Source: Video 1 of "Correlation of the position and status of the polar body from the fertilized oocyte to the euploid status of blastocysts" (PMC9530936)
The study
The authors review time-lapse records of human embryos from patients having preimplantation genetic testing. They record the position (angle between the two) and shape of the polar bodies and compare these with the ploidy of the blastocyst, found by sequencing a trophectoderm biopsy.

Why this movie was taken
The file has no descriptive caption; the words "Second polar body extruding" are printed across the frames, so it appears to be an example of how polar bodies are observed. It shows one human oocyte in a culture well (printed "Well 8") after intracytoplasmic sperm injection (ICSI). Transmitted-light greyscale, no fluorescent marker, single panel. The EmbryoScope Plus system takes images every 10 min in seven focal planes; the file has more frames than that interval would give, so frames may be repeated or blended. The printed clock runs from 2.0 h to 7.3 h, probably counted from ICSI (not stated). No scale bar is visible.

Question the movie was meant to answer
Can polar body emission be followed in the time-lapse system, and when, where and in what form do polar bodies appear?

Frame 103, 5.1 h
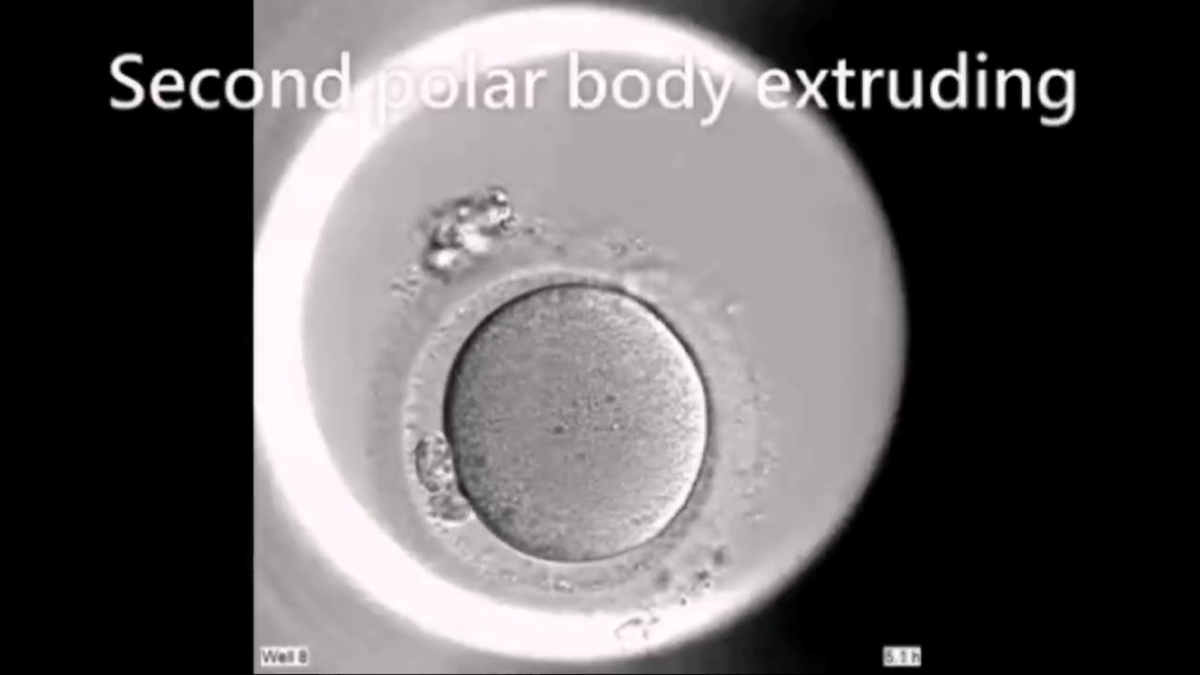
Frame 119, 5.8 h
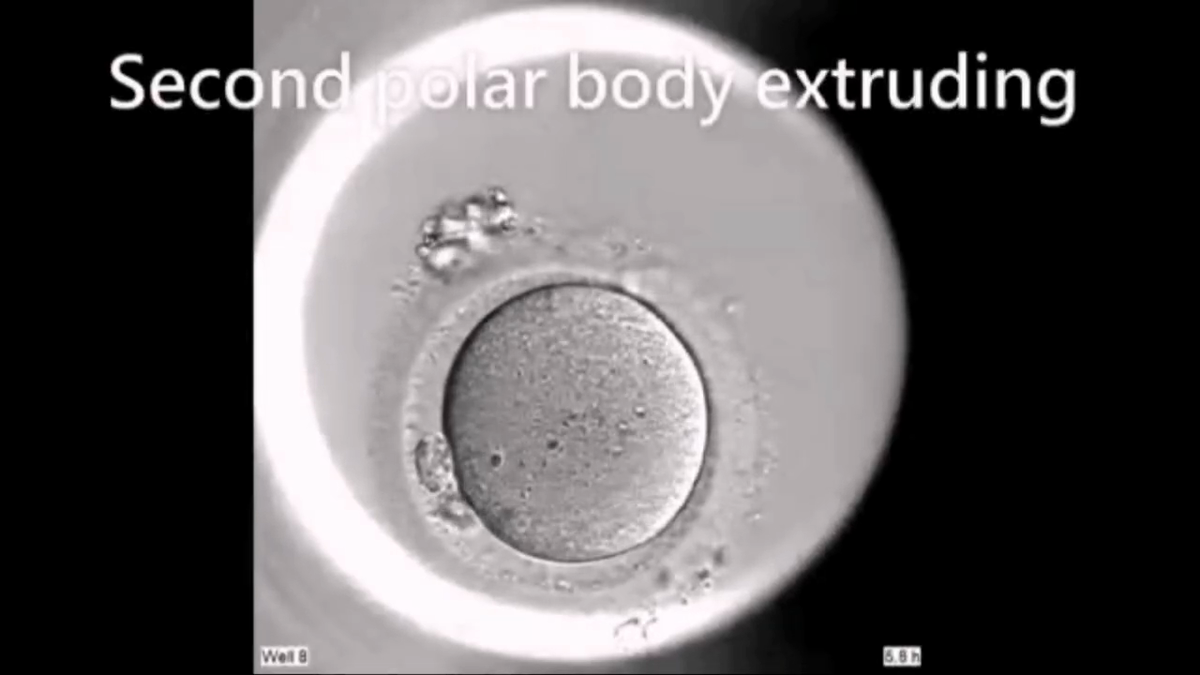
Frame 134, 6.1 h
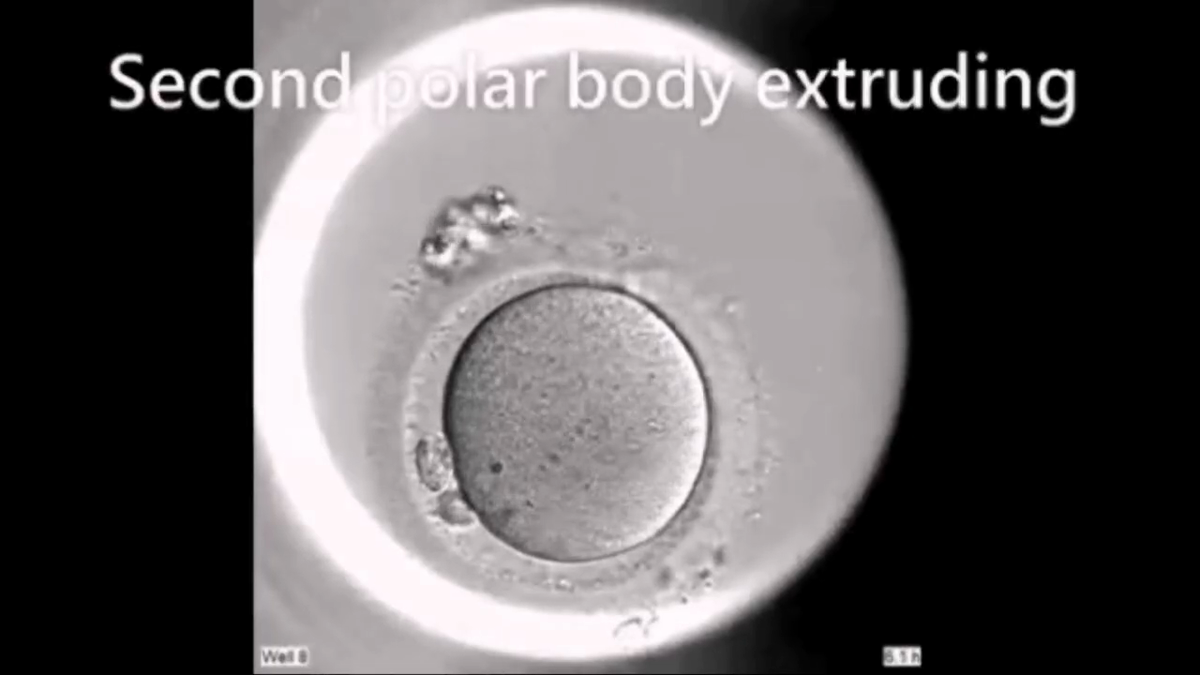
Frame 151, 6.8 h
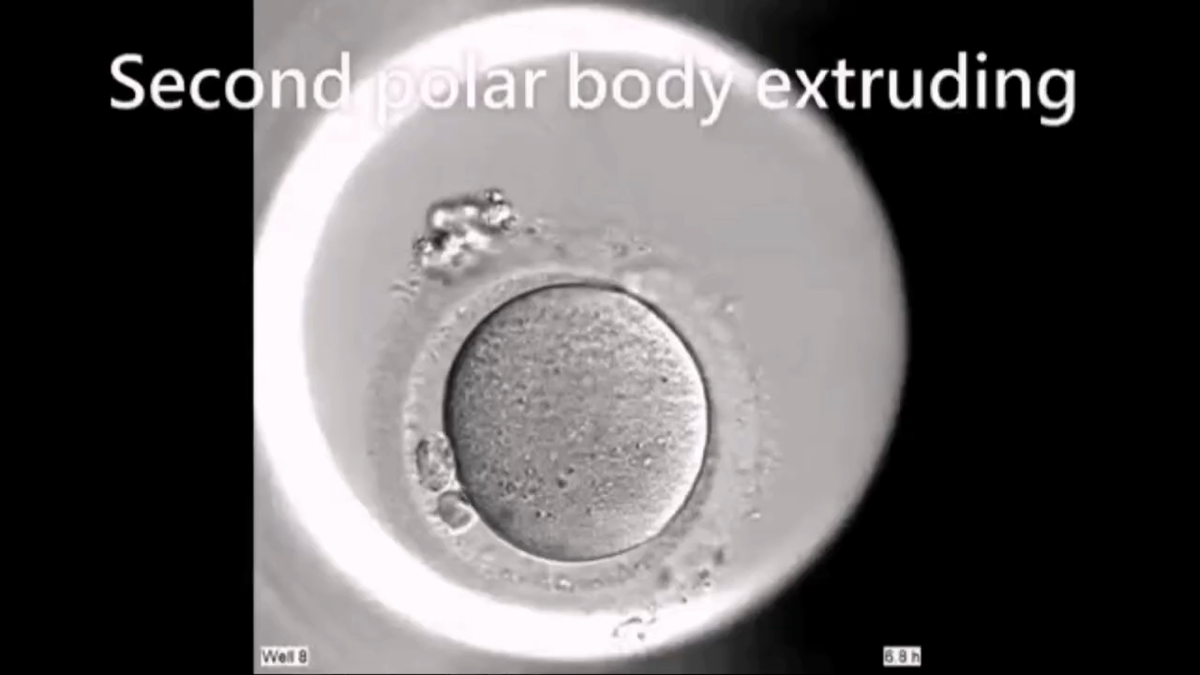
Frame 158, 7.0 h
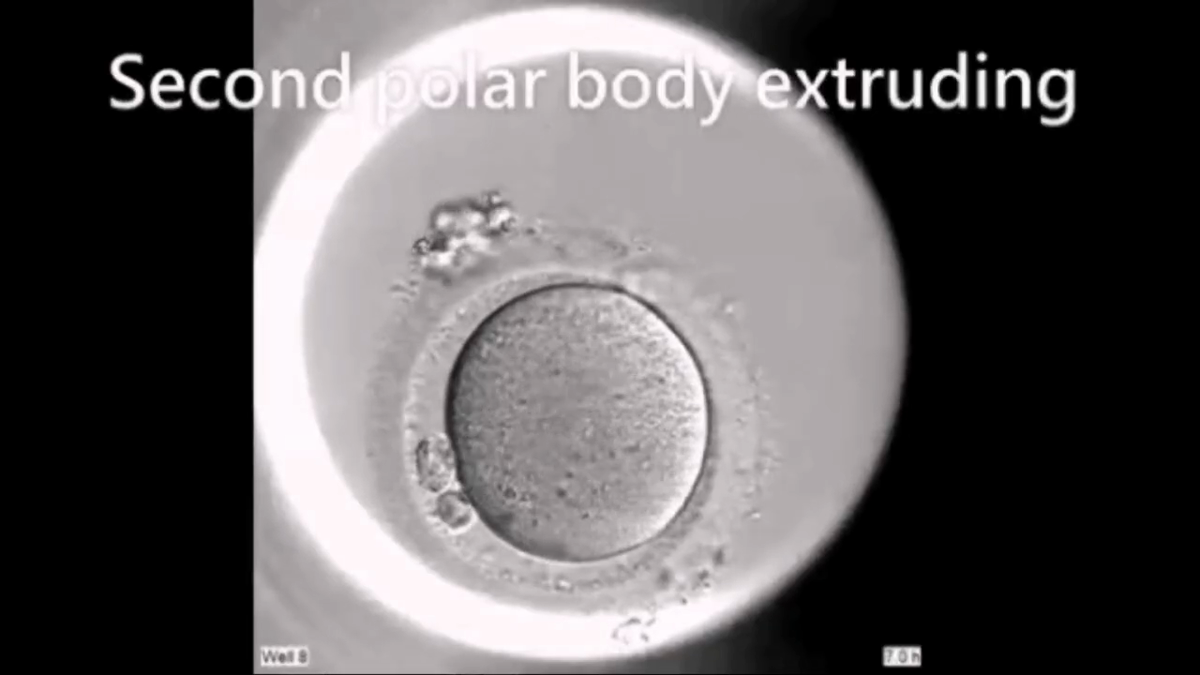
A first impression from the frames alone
Long, nearly straight, regional cytoplasmic drift after meiosis II, before any pronucleus is visible. Seen: the largest once-central inclusion travels about a quarter of the egg's diameter between about 5.1 and 7.3 h. It moves almost in a straight line, roughly parallel to the direction from the first polar body to the second, and slows at the end. A small dark inclusion in the half away from the polar bodies is visible from about 6.6 h and hardly moves until 7.0 h, and the dark patch under the cortex also stays put. Known: human eggs show cytoplasmic rearrangement before pronuclei appear. Inference: motion limited to one region suits an internal flow better than a rigid roll, perhaps a cortical actomyosin flow with a return current or the growing sperm aster displacing organelles. The background does not explain the fixed direction, the onset about 1.5-2 h after the lobe stopped growing, or the arrest before pronuclei show.

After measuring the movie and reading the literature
Egg contents drift sideways before pronuclei become visible
In one human egg filmed after sperm injection, the visible cell contents drifted along the polar-body side from about 5.5 hours; in the last 40 minutes the contents on the near side kept moving after those on the far side had stopped, while the egg's outline and polar bodies stayed still.

After a human egg expels its second polar body, its contents rearrange before the two pronuclei show. Does this egg show a long, straight, regional drift in that interval? The cause cannot be tested here: that needs the other focal planes, a marker for the sperm aster, and more eggs. Everything below is one egg in one plane.

The drift is real. The main dark inclusion creeps about 12 px from 3.7 to 5.5 h, then travels 64 px (23% of the egg's diameter) by 7.3 h, almost straight (net/path 0.95) and 13 degrees from the line joining the polar bodies. A kymograph over every frame shows one continuous track. The first polar body, cortical patch and outside debris shift no more than 3 px. Only the 27 or so distinct images were tracked.

The description needs correcting. Fast movement starts near 5.5 h. It is not regional at first: at 5.8-6.7 h the half away from the polar bodies moves at 31 px/h and the near half at 18. From 6.7 h the far half is at 0 and the near half at about 12. Of eight inclusions tracked through that last interval, four of four low ones continued, three of three high ones had stopped, and one between moved partly. The reader's stationary marker was seen well only after its half had stopped. The supposed arrest rests on the last interval alone.

Flow or roll? Inclusions separate as the far half stops (97 to 125 px for one pair). A rotation about the egg's centre with depths within 60 px leaves 3.7 px, against 1.3-1.7 for synthetic rolls. Against my reading, a roll with free depth and translation leaves only 2.1 px, and the last four images alone fit a small roll at 1.4 px. Early motion is uneven, one neighbouring pair first closes and then opens, and several weak links were made by eye. Internal flow is favoured; a roll is not excluded.

The source paper's four figures concern polar body angle, shape and timing, and the text read does not mention cytoplasmic movement. The nearest work opened describes a cytoplasmic wave and centripetal granule movement in human zygotes, attributed by others to the sperm aster; rhesus zygotes show streaming in the same window. So motion here is expected. What may be left as new is the far-half-first stop, in one egg. Frog extracts, where organelles halt inside a growing aster, are only an analogy: no aster or pronucleus is visible. Alignment with the polar bodies may be chance.

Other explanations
1. Rigid three-dimensional roll of the interior or whole egg: about 25%. AGAINST: nine tracks fitted to rotation about the egg centre leave 5.5 px rms with depths within 35 px and 3.7 px within 60 px, against 1.3-1.7 px for synthetic rigid rolls with 2 px noise; free depth (120 px) still leaves 2.8 px and pushes inclusions to the egg's limit; cortical patch fixed. FOR, and against my reading: adding translation lowers the residual to 2.1 px; the last four images alone fit at 1.4 px with depth 60 px if the low inclusions share one depth and the high ones another. The synthetic rolls moved less on average (14-22 px) than most real tracks, and some real links are by eye, so real noise may exceed 2 px. Cortical rotation is reported in primate eggs. Disfavoured, not excluded.
2. Cortical actomyosin flow with internal return current: about 10%. No cortical movement or return current seen in this plane, but the cortex is poorly resolved.
3. Calcium-linked or fertilization-cone movement: about 3%. Published movements in activated human oocytes are brief, reverse direction and show no consistent polar body relation; mouse flows were local near the male pronucleus.
4. Stage drift, focus change, blended frames or mistaken identity: about 2% for A (fixed landmarks, continuous track); a change of focal plane cannot be fully excluded for weak upper inclusions.

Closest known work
NEAREST: PMC8620661 (opened, keyword passages): human zygotes by time-lapse; granules move to the centre (halo), and a cytoplasmic wave starts at the initial male pronucleus site and extends to the opposite side, as reported earlier by Coticchio 2018 (known only through this paper, not opened). Same: whole-ooplasm movement around pronuclear formation. Differs: radial or centripetal, no single-inclusion tracks in passages read. LEFT AS NEW: only the far-half-first stop and the near-parallel direction, in 1 egg; whether the original wave papers already show these is unknown to me.
PMC6814755 (opened, passages): rhesus zygotes; cytoplasmic streaming displaces the sperm head before the male pronucleus forms. Same window; differs in species and marker.
PMC3334266 (opened, passages): velocimetry in human oocytes that failed after ICSI and were activated with PLC zeta; brief reversing movements.
PMC7864974 (opened, passages): mouse; local inward flows, no global flow.
PMC8713988 (opened, passages): mouse and abnormal human zygotes; vortices at cytokinesis.
PMC7759381 (opened, passages): frog egg extract; organelles move at the aster edge, then mostly halt. Analogy only.
PMC11989818 (opened, passages): second polar body behaviour in human zygotes; no flow in passages read.

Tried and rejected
Clock crops in checks missed the clock; a check succeeded. The fitted egg outline in a check is unreliable (few inliers, centre mismatched) and was not used. Automatic linking in a check failed for E (captured by A), G before 6.8 h, D in the last image, B at 6.3 h, and weak upper blobs early; these were set by eye or left blank. In-plane rigid rotation did little better than translation (3.28 against 3.36 px per step; affine 2.73; zero motion 5.5). Rejected: mistaken identity of A, stage drift, a drift regional from the start, and my earlier wording that the early phase is a near-block translation (upper 35 against lower 15 px/h at 5.5-6.0 h). No nascent pronucleus could be made out in late frames.

